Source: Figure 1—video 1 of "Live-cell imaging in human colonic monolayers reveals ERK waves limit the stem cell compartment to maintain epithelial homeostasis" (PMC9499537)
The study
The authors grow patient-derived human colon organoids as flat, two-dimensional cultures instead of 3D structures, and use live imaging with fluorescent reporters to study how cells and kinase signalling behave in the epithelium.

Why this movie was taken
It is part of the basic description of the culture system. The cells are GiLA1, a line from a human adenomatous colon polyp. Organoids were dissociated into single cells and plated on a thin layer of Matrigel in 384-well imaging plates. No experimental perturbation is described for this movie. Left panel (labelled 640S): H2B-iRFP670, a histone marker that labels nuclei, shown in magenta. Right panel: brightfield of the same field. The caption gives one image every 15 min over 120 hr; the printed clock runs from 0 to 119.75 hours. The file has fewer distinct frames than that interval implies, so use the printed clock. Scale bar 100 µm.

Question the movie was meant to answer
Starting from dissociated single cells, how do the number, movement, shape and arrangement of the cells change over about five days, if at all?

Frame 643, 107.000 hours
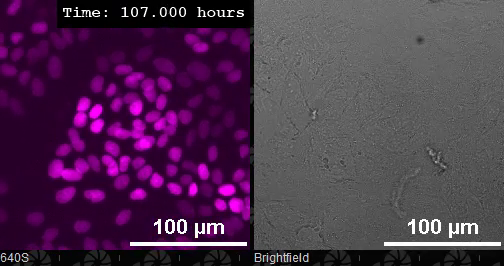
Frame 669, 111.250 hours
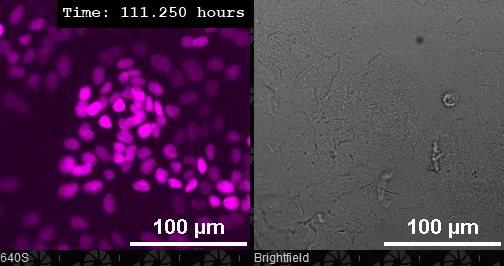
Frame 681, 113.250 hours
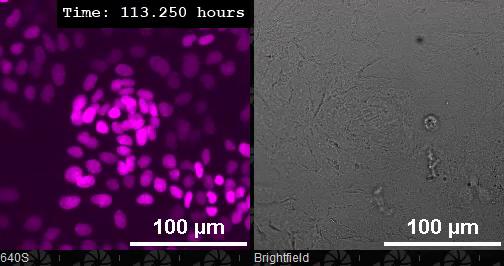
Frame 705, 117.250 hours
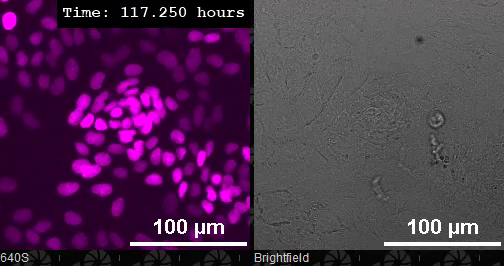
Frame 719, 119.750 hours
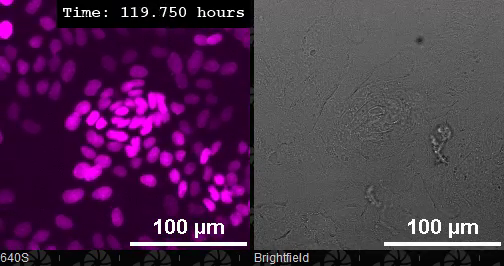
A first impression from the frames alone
Nuclei in the dense patch line up around its centre, like a vortex-type alignment centre. Seen: by 111-120 h nuclei above and below the core lie sideways, those on the right flank stand upright, several are curved, and concentric brightfield texture sharpens over the same place. At 106-107 h nuclei already loosely ring a bright central nucleus. Known: in other cell layers, defects in orientational order can focus stress and seed mounds or layering. Inference: the node may form where alignment closes into a circle, rather than simply where cells are most numerous. Circumferential squeezing during doming could produce the same pattern as a consequence.

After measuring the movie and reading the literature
Nuclei circle the centre of a forming node
In one filmed human colon-polyp culture, nuclei around a forming crypt-like cluster lie side-on to its centre from about 108 hours, as crowding there begins; a second movie shows crowding before clear alignment, so whether the ring helps make the cluster is unknown.

What could not be tested comes first. There is no side view, actin marker or perturbation, the intended negative control had too few nuclei, and only two movies show a node forming. Cause is therefore open.

The circular arrangement itself is real in the main movie's one node. I scored how far each nuclear long axis lies along the circle round the node. With the centre taken from the final brightfield whorl and tracked back, the score is weak until 107.5 h (0.02-0.29), then 0.47-0.61 in 5 of 5 windows, matched by at most 1% of other positions. A density-based centre agrees in 3 of 5 windows but falls to 0.21 at the end, and the whorl centre was chosen from circular texture. A search that allows for choosing the centre beats shuffled angles in 11 of 12 windows, from 98.8 h. Synthetic nuclei show the method neither invents nor misses the pattern. Against its specificity, equally high scores often occur elsewhere in the field.

The timing is mixed. Alignment reaches its plateau when about 14 nuclei lie within 30 um, and the count later reaches 20, so most crowding follows. Yet the inner 20 um starts filling in the same 2.5 h window. In Fig 5 video 1 density was high while alignment was weak (0.13-0.14), then scores of 0.19-0.52 followed. That is one node for alignment early and one for density first. The winding number reads +1 at 107.5-110 h but slips to +0.5, so a stable vortex-type defect is not shown, and no rotation was established.

Across 4 other node movies, 1 repeats clearly by measurement. Fig 4 video 4 is whorled at its start, but a dense spot scores 0.46 after PMA, so loss with PMA is only suggestive. Fig 6 video 1 and Fig 4 video 1 are mixed.

The paper describes dense packing; a word search found no mention of orientation. Its Fig 2 DAPI and Fig 4 ERK-KTR panels plainly show wrapping. Figure 1 supplement 1 and several later figures were not opened. Integer defects shaping tissue are already known in Hydra. What remains new is a time course of circular order at one forming human colon node.

I favour wrapping that develops with compaction (55%, inferred), over a shared cause (20%), alignment as the seed (15%) and centre choice or chance (10%). Many nodes, with centres picked blind to the outcome, would decide the order; perturbing alignment would test the cause.

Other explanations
1. Alignment closes into a +1 centre and seeds the node (about 15%). For: plateau before most crowding, search-corrected order from 98.8 h, winding +1 at 107.5-110 h in 1 node. Against: winding not stable; the 100-102.5 h peak is transient and its centre was chosen from the end state; equal scores occur elsewhere without a node; the order of events was reversed in the only other movie of node formation (1 for, 1 against).
2. A shared cause, such as a contractile ring or a bright-clone/dim-neighbour boundary (about 20%). For: node sits in a bright patch bordered by dim nuclei; alignment reaches 40-60 um (T 0.26-0.51). Against: nothing direct; no actin or junction marker, so untested.
3. Chance, centre choice or segmentation (about 10% in total; mostly affects timing). For: the score depends on the centre after 115 h and before 107.5 h; the KRAS-on control was not clean. Against: synthetic test, two centres agree at 107.5-115 h, visible in nuclei and brightfield and in published DAPI.

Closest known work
PMC9499537 (source, opened): same nodes, wrapping visible in figures; no orientation measure in what was read. 
PMC11740953 (passages opened), nearest on mechanism: integer defects in actin organise stress that shapes the Hydra head, and it cites 3D growth of cellular vortices shaped by integer defects (Guillamat 2022, PMC7612693, not opened). Same idea with causal tests; differs in tissue and in using actin. 
Abstract only: PMC11754464 (polar order, defects and layering in Myxococcus), PMC10112887 (extrusion and nematic/hexatic defects in a model layer), PMC6625996 (crypt/villus-like domains in intestinal monolayers). 
Left as new: a measured time course of circular nuclear order round one forming colon node. No paper measuring it turned up in four searches, which is a thin search.

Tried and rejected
Frame-by-frame density peak as centre jumped between patches; replaced by tracked centres. First segmentation oversplit and lost nuclei; fixed. Single-frame winding too noisy (+1 in 0-25% of readings); pooled. Rotation: no off-node control, not claimed. KRAS-on movie as negative control: too few nuclei, and one p of 0.04. PMA loss of order: suggestive only, because the densest spot changes and frame 13 scores 0.46. A check stopped with an error and a check returned nothing; both rerun.

